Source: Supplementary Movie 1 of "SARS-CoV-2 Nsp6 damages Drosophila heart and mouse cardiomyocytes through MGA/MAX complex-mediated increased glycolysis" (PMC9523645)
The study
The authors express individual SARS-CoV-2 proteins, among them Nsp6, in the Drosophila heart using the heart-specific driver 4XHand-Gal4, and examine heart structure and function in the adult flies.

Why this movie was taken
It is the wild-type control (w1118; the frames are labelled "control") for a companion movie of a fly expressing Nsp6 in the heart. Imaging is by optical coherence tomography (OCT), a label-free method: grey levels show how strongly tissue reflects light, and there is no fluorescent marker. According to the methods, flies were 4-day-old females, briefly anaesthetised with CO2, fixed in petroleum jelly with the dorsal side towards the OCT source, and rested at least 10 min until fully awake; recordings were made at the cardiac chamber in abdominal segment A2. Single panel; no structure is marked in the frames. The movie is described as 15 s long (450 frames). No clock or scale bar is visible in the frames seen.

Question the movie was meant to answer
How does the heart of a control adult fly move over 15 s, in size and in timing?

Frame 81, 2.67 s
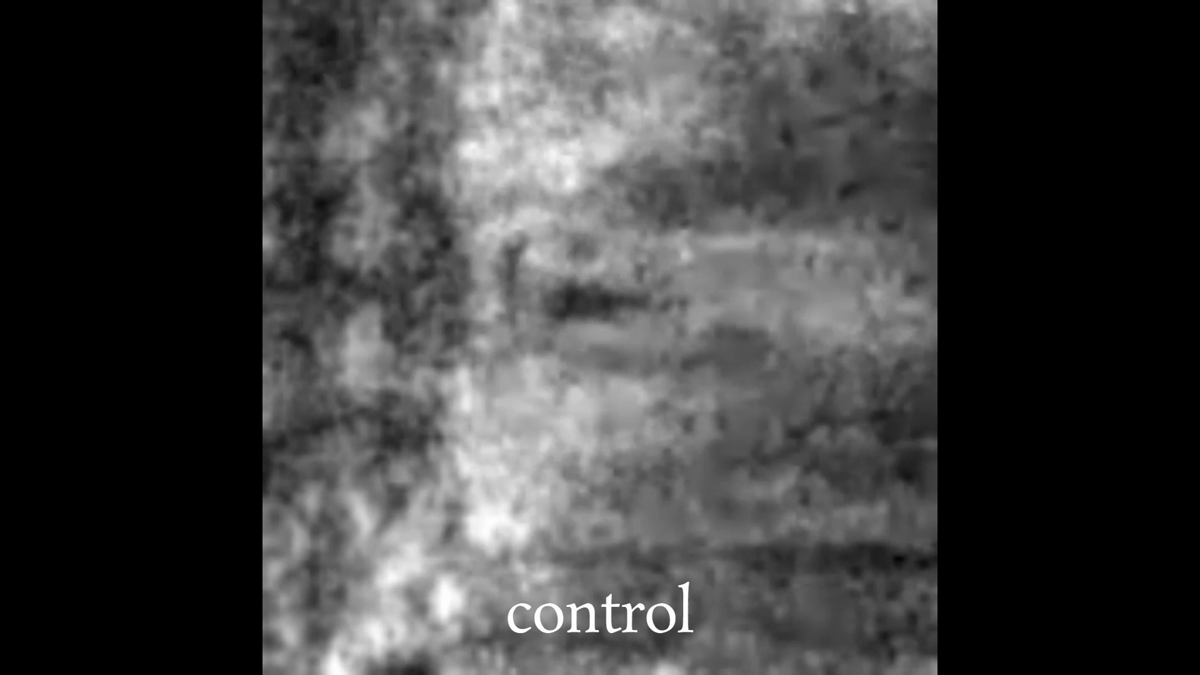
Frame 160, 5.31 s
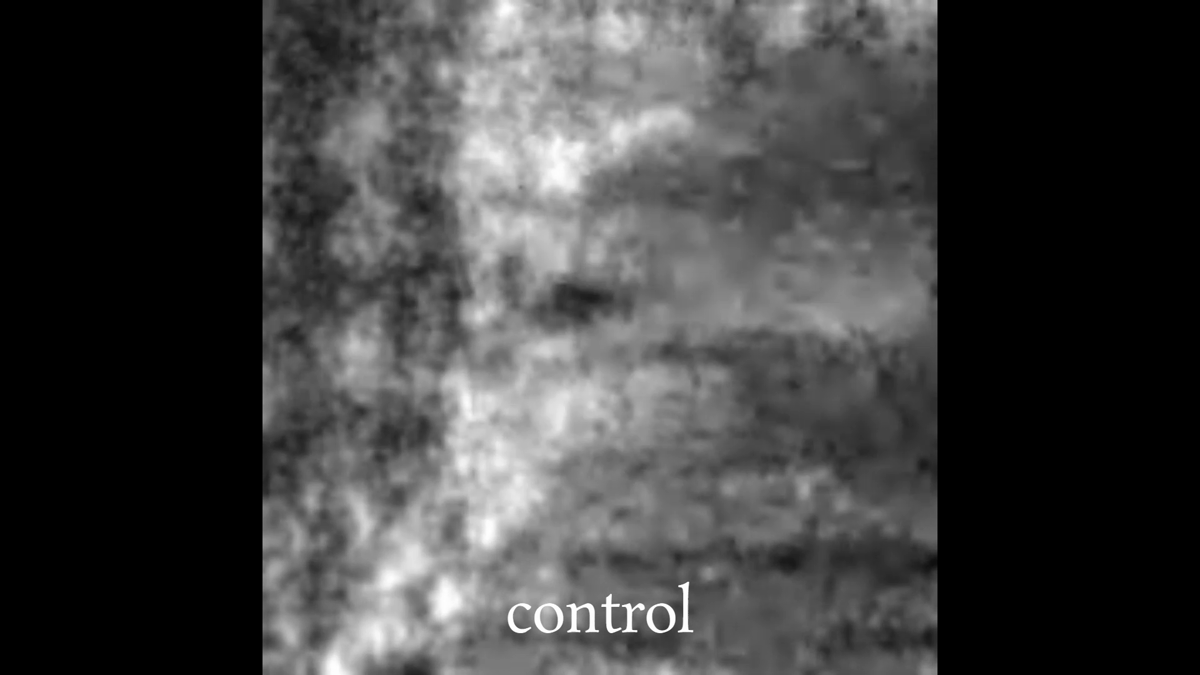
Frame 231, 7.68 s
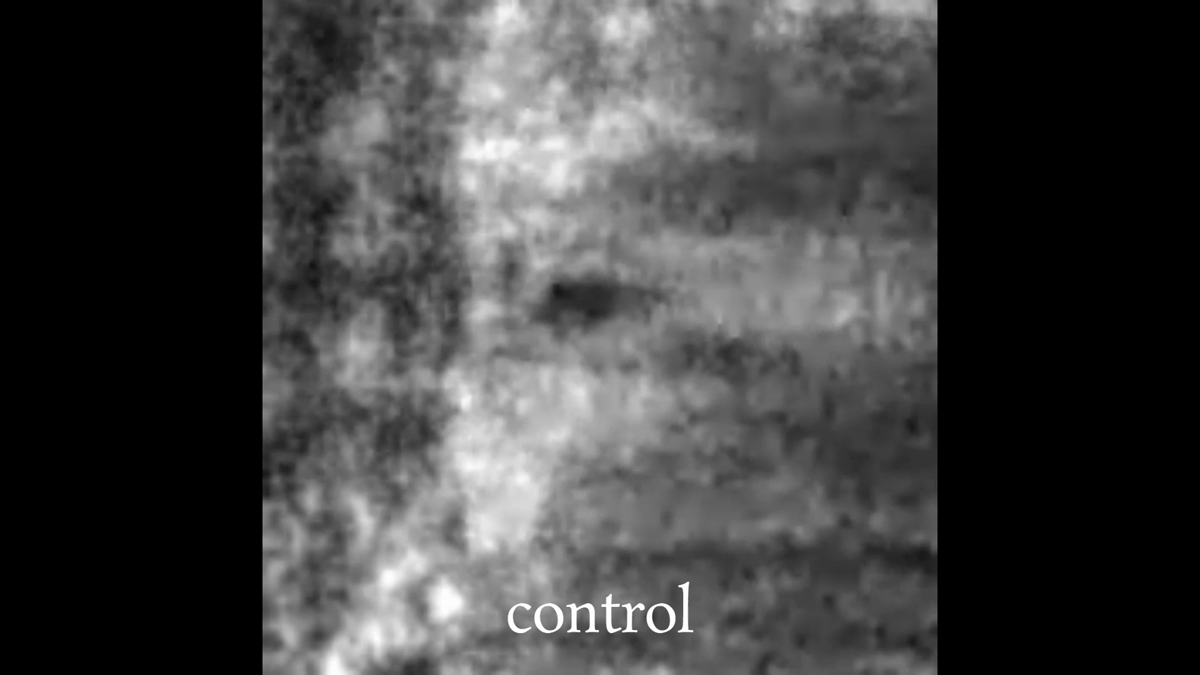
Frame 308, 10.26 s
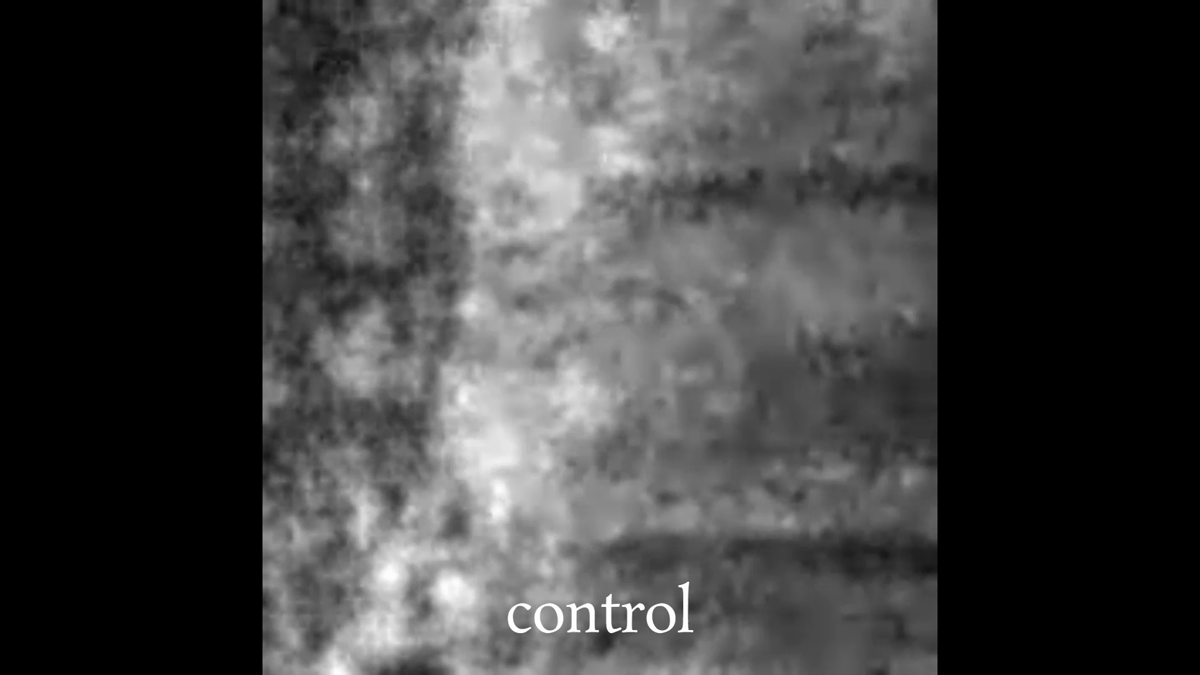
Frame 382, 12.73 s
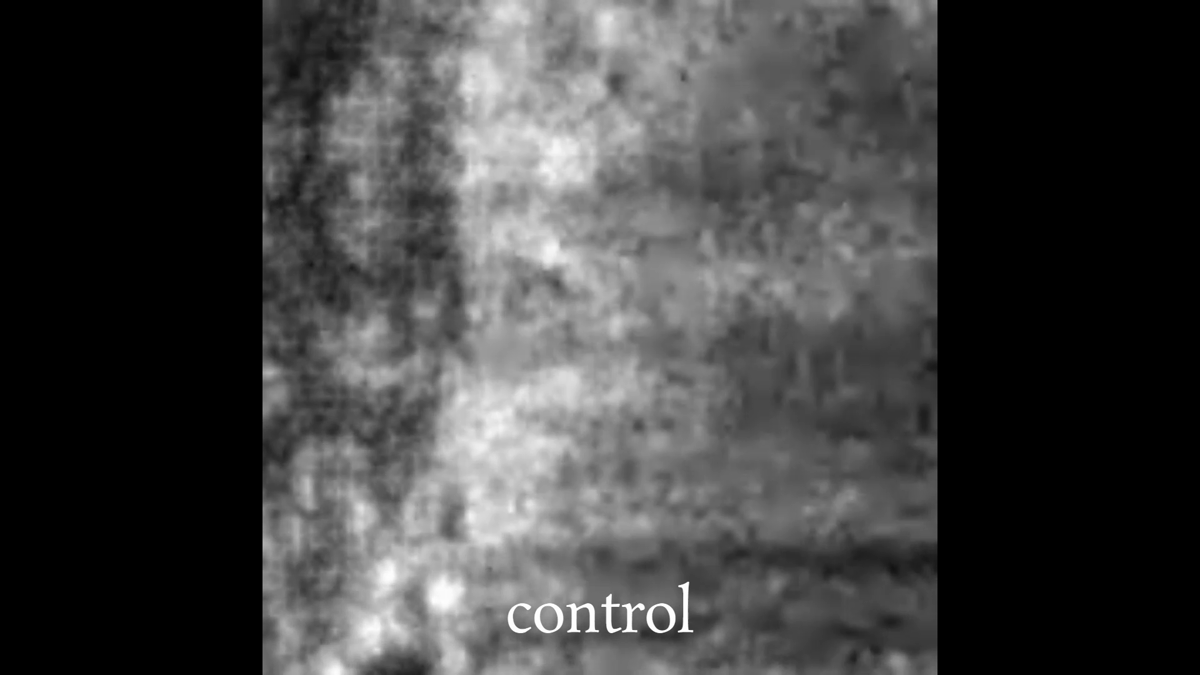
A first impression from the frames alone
Open rests separate episodes of different beat rate, as if the heart switches pacemaker or beat direction. The frames and kymograph show three prolonged openings, at about 4.98-5.24, 6.9-7.2 and 8.65-9.05 s. They fall at rhythm boundaries: about 5 beats per second before the first, about 3.4 per second between the first and second, about 4.5-5 per second between the second and third, and a lost lumen after the third. The rests begin about 1.9 and 1.75 s apart and the last is the longest. Randomly skipped beats would not be expected to fall at changes of rate. It is established that adult fly hearts alternate between headward and tailward beating, driven from different ends and influenced by nerves. That this movie shows such reversals is inference, because one section cannot show direction. Abdominal pumping, a reflex in the awake fly or a lingering effect of CO2 are alternatives. If true, pauses and a mixed rate in a control fly would be normal behaviour that an arrhythmia score could mistake for disease.

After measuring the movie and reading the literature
Fly heart changes pace after held-open pauses
In one control fly the heart stopped wide open three times, and after two of the three stops it beat at a different rate; one slice cannot show whether the beat changed direction.

What this movie cannot answer comes first: whether the heartbeat reverses. That needs the order of contraction along the tube, and the movie shows one slice in abdominal segment A2.

What is seen, in one fly, is narrower than the first reader's account. The chamber stays open three times, for 0.33-0.47 s against 0.11 s in ordinary beats. At two of the three rests the rate changes: 5.08 Hz before the first, 3.37 Hz between the first and second, 4.50 Hz between the second and third. Cutting the record at these two rests fits better than any other two cuts (1st of 435), although the second cut is only slightly better than its neighbours. The last rate is not clearly different from the first (p=0.06), and the later blocks hold five and six intervals. After the third rest nearby tissue moves and the lumen is lost, so rhythm there is unknown. Three milder long openings of 0.18-0.19 s have no clear rate block around them.

The slow block is slow because the chamber stays shut longer, while openings keep their length. The lumen shrank about a second before the first rest with no change in rate. All three rests end in a one-frame bulge just before closing, modest at the first. I infer that another segment may have contracted first, but this would not identify which end, and the third bulge coincides with tissue movement.

Adult flies do alternate headward and tailward epochs and occasionally pause when relaxed (PMC5362267), under different proposed nerves (PMC12965717). So reversal is plausible, about 35%. Movement is at least as likely: larval hearts slow and stop open when the body wall contracts (PMC2932686), and tissue shifts here near the second and third rests. The Nsp6 movie gives no clear repeat (0 of 1).

The source paper does not mention the pauses in the passages searched, and its strips show 2 s. Its 15-s movies answered a reviewer who noted varying rates. Counting whole movies as the Methods state gives about 48-49 openings in the control and 47 in the Nsp6 fly, if both last 15 s. Pauses and lumen loss would then make this one control look as slow as the mutant. That compares single movies, and the Nsp6 playback time is unverified.

I regard this as a new example of known physiology. The classic reversal papers could not be read and may already contain it.

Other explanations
1. Body movement or mechanosensory response, about 45%, may coexist with reversal. FOR: larval hearts slow and stop in diastole during body-wall contraction (PMC2932686). Here tissue below the heart is displaced from frame ~121, the upper box moves from +0.6 to -1.6 px between the slow stretch and rest 2, and the lower box from -1.6 to -6.1 px from rest 3 to just after it (half-resolution px). AGAINST: superficial tissue shows 0 px shift through rests 1 and 2; no sharp movement at rest 1; a filling heart could displace its neighbours; that work is in larvae.
2. Intrinsic irregularity or residual CO2, about 15%. FOR: CO2 and handling preceded imaging; milder long openings occur. AGAINST: first 23 intervals vary by only 6%.
3. Slice drift, about 5% for the rate changes, likely contributor to the lost lumen. AGAINST for rests 1 and 2: superficial correlation 0.96-0.98 and drift should alter size more than timing.
4. Repeated frames, under 1%.

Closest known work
Nearest opened: PMC5362267 (by search words). Same: intact awake adult flies including w1118, anterograde and retrograde epochs, occasional end-diastolic pause. Differs: direction is measured there; no passage seen linking pauses to rate changes. Left as new here: only this one-fly example of rate change at two held-open rests, with the bulge before closing.
PMC12965717 (opened): A2 OCT with the same make of system; discusses alternating beat direction and its nerves; OCT section does not use direction.
PMC2932686 (by search words): larval diastolic arrest with body movement, pauses of 2-3.5 s; here under 0.5 s, adult.
PMC11925464 (by search words): notes periodic retrograde flow in adults.
Not read: PMC6725498, Dulcis and Levine 2005 (tried, unavailable); Wasserthal 2007 and Slama 2010 (seen only as citations). These may already describe pauses and rate changes at reversal.

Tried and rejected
Frozen frames: none. Slice drift as main cause of the two rate changes: rejected; as contributor to the lost lumen: kept. Hidden beating while the lumen is lost: not found at the lumen centre (p=0.45), where the same test finds 5.04 Hz in frames 61-120; other boxes gave p=0.044, 0.054 and 0.07 at 3.16, 2.17 and 3.75 Hz among seven, so beating is neither shown nor excluded. Direction from wave shape: no usable criterion. First registration failed on a software argument, redone. One long opening (413-418) was left out of the final-block rate by choice.

